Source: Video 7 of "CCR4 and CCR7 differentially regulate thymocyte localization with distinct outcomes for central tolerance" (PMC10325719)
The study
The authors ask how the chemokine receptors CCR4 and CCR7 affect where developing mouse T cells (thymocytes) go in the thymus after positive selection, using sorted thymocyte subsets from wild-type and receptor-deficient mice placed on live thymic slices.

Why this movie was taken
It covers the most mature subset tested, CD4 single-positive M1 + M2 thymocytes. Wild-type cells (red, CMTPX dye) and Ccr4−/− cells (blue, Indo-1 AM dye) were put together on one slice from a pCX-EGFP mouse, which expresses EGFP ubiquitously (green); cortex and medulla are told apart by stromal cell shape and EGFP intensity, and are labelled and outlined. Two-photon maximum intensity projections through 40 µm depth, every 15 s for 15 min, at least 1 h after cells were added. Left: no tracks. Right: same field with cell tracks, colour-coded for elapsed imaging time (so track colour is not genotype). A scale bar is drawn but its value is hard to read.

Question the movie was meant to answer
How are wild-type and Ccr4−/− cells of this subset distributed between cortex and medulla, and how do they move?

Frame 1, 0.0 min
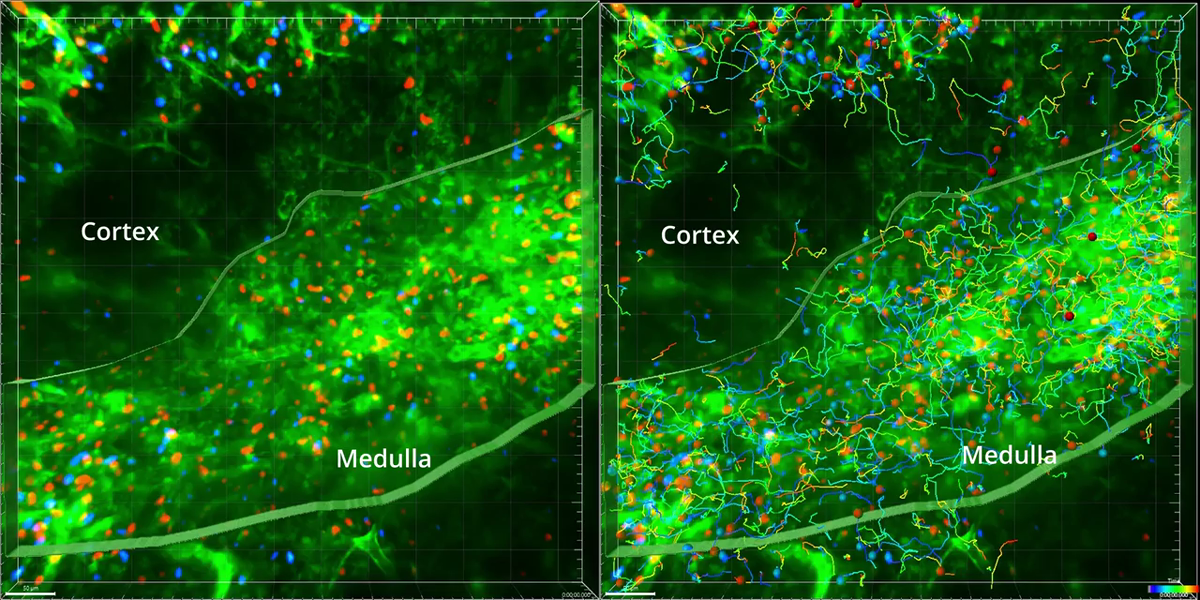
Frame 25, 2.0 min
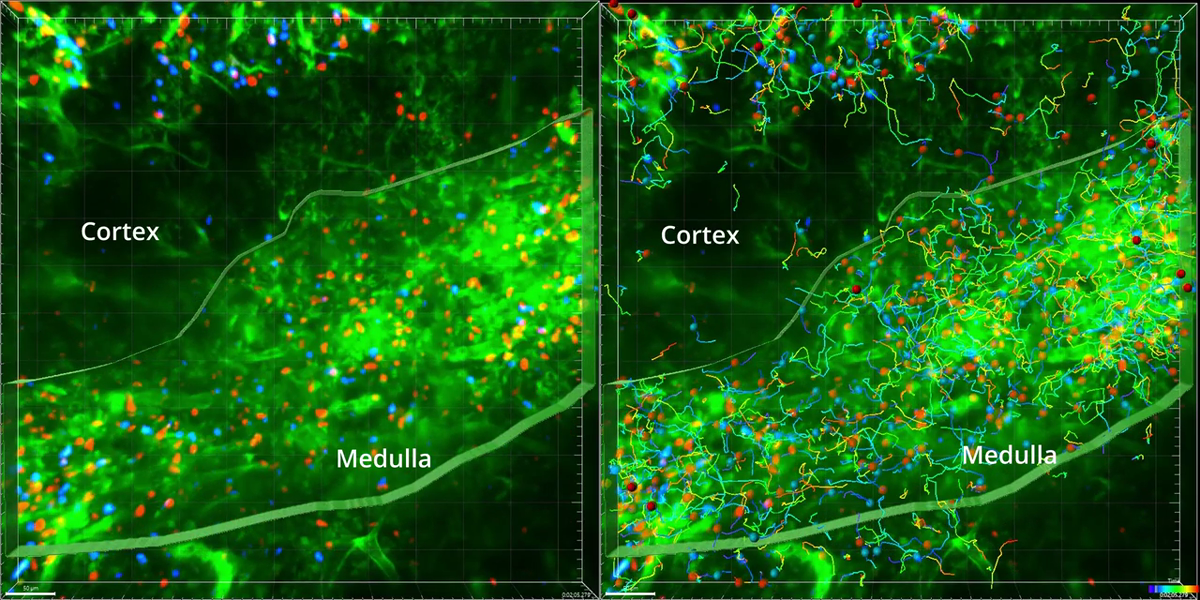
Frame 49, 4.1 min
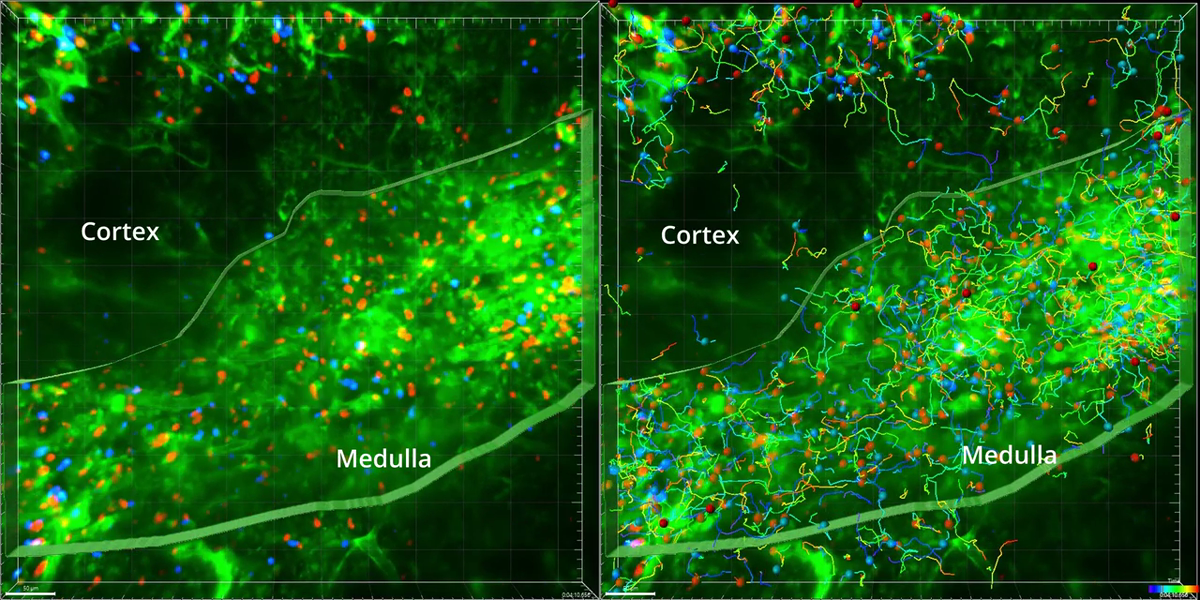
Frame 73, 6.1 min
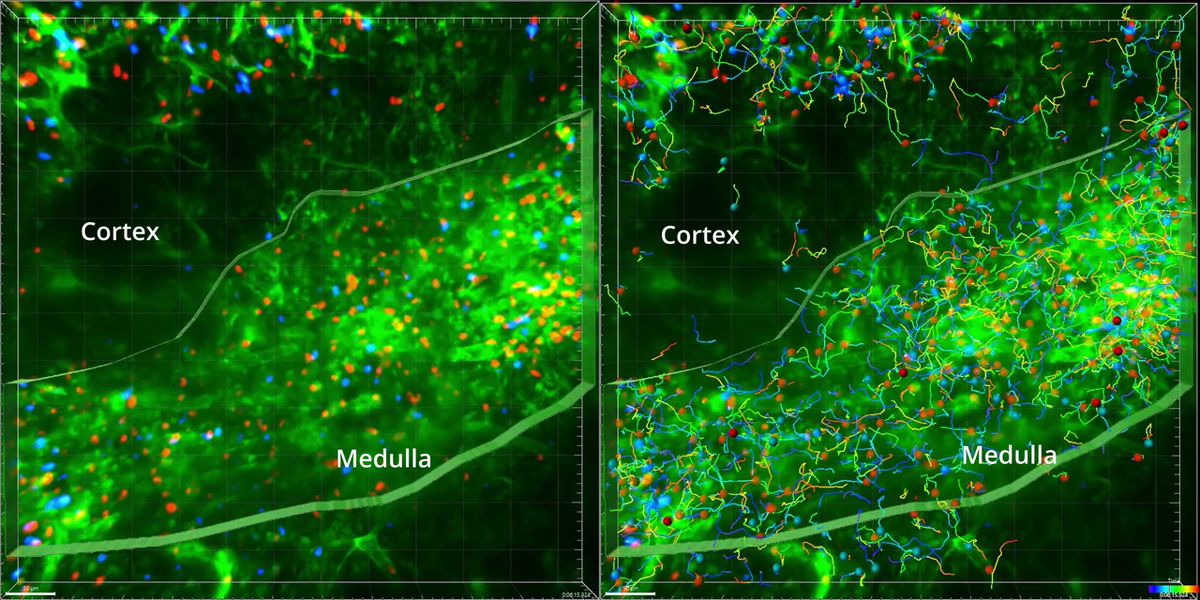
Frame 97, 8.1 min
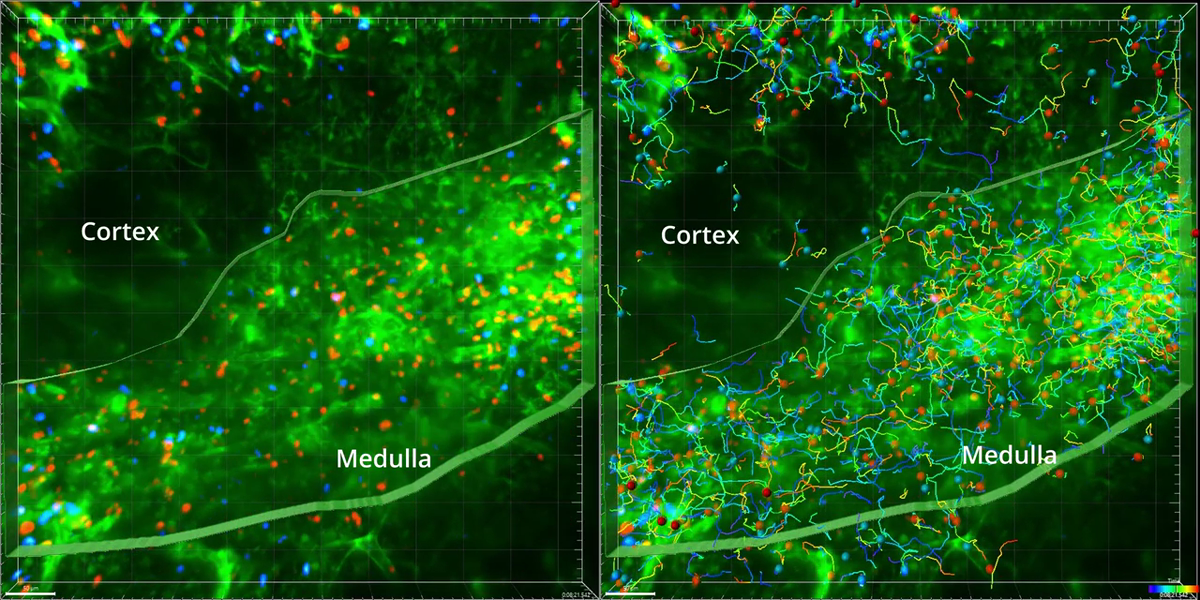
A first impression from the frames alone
Wild-type cells are more strongly enriched in the medulla than Ccr4−/− cells, in a subset expected to depend little on CCR4. Both genotypes concentrate in the medulla, but the notes' counts give wild-type about 3.7-fold and Ccr4−/− about 1.9-fold higher density there than in cortex. The wild-type to Ccr4−/− ratio is 2.4-3.0 in medulla and 1.3-1.5 in cortex, a contrast that does not depend on the input ratio. From other work, CCR4 falls with maturation while CCR7 is retained, so a twofold difference is not obviously expected. Residual CCR4 use by the M1 fraction, an imprint of slower earlier entry, or a dye effect could explain it (inference). One slice without a dye swap cannot decide.

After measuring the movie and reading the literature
Medulla bias without CCR4: real here, already plotted
In this one slice, normal mature thymocytes are about twice as biased towards the medulla as cells lacking CCR4, but the paper already plots this comparison over many movies, finds no significant difference, and names the same weak trend and the same possible cause.

What could not be tested comes first. No dye-swapped, wild-type versus wild-type, or second M1+M2 wild-type versus Ccr4-/- movie is supplied, and the paper's own pooled test of this comparison is not significant.

Within this slice the first reader was right. Wild-type cells are denser in medulla than cortex by 4.1-fold, Ccr4-/- cells by 1.8-fold, close to the reader's 3.7 and 1.9. The wild-type to knockout ratio is 2.7 in medulla and 1.2 in cortex, an odds ratio of 2.3. It is above 1 at 60 of 60 time points, though these are repeated looks at one slice. A spatial bootstrap gives 1.65-3.03. All three cortical zones, including the crowded fibrous strip, sit at 1.2-1.3 and all three medullary thirds at 2.2-3.2. Removing cells that overlap EGFP, moving the border, or measuring area instead of counting does not remove it. Bright EGFP hides red cells more than blue, which works against the result. The single ratios are less firm: without the fibrous strip they nearly double.

The other movies agree in part. CD4SP SM cells show the same direction (odds ratio 1.64); the DP movie does so weakly, with an interval that includes 1. In Video 8 the red cells, lacking both receptors, are less medullary, so red dye alone does not create enrichment, although the genotypes differ.

The paper already covers this. Figure 5C plots the pairing movie by movie, with lines in both directions; the means are about 4.6 and 3.6. The text names the downward trend and suggests CCR4 activity in M1 cells, also one of the first reader's ideas. Dyes were swapped, reportedly without effect. This display movie seems to show more than the pooled difference, but no plotted pair clearly matches my ratios.

The cause is untested. Figure 1 shows CCR4 on about 40% of M1 and 2% of M2 cells, and M1 cells migrate to CCL22, so 'expected to depend little on CCR4' is truer of M2 than of the mixture. The displayed sort has only 4.4% CCR4+ cells, too few for the 17-point shift here, but CCR4 staining falls at 37 C and one plot may not represent this sort. An in vivo study found Ccr4-/- cells reaching the medulla like wild-type competitors.

Verdict: real in 1 slice; in print as a non-significant trend; cause open. Separate M1 and M2 sorts with both dye orders would decide.

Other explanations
Rivals to a real WT vs Ccr4-/- difference in this slice: 1) Dye or optical effect, about 0.15. For: WT is red in all 3 WT movies opened; no swap movie is available. Against: Video 8 shows red less medullary (1 movie, different genotypes), spike recovery and bleed-through tests do not produce it, and the authors swapped dyes and report no effect. 2) Fibrous zone or border drawing, about 0.03. Against: 3 of 3 cortical zones agree and OR is 2.09-2.53 with the border moved or left out. Accounts of the cause if the difference is real (all untested here): 3) slice or sort variation with little CCR4 effect, about 0.4; for: Fig 5C ns with crossing lines, in vivo parity in PMC4105241. 4) CCR4 use by M1, about 0.4; for; against: 4.4% CCR4+ in the displayed sort. 5) Imprint of earlier CCR4 loss, or a different M1:M2 or CCR7 make-up of the knockout sort, about 0.2; Fig 6-figure supplement 1 is reported to show unaltered subset frequencies in Ccr4-/- mice (legend text only), which speaks against a changed make-up.

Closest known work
PMC10325719 (source, opened): same comparison pooled over movies, trend named, not significant; what is left is only the ratio in this one movie. PMC4105241 (opened): CCR4 marks an early SP4 window, is absent from CD69- SP4 cells, and Ccr4-/- thymocytes reach the medulla like WT competitors; differs in using steady-state thymus and competition, and argues against a strong effect. PMC6053179 (opened): same two-dye slice assay for CCR8, slight loss of medullary enrichment in bulk CD4SP; cites Hu 2015 for CCR4 in CD4SP entry. I did not find Hu 2015 by search; an identifier I tried was not in the open collection, so it was not read.

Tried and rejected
Threshold, drift over time, fibrous zone, patchiness, border placement, EGFP bleed-through, double-coloured blobs, unequal detection, and counts versus area were each tested; OR stayed 2.09-2.71 averaged over time. 'Red always looks medullary' fails in Video 8. Withdrawn from my first draft: the claim that about 4% CCR4+ cells rule out direct CCR4 use. Fig 1 gives about 40% in M1, and staining falls at 37 C. Not done: tracking, fluxes across the border, depth (lost in a projection), matching to a Fig 5C pair.

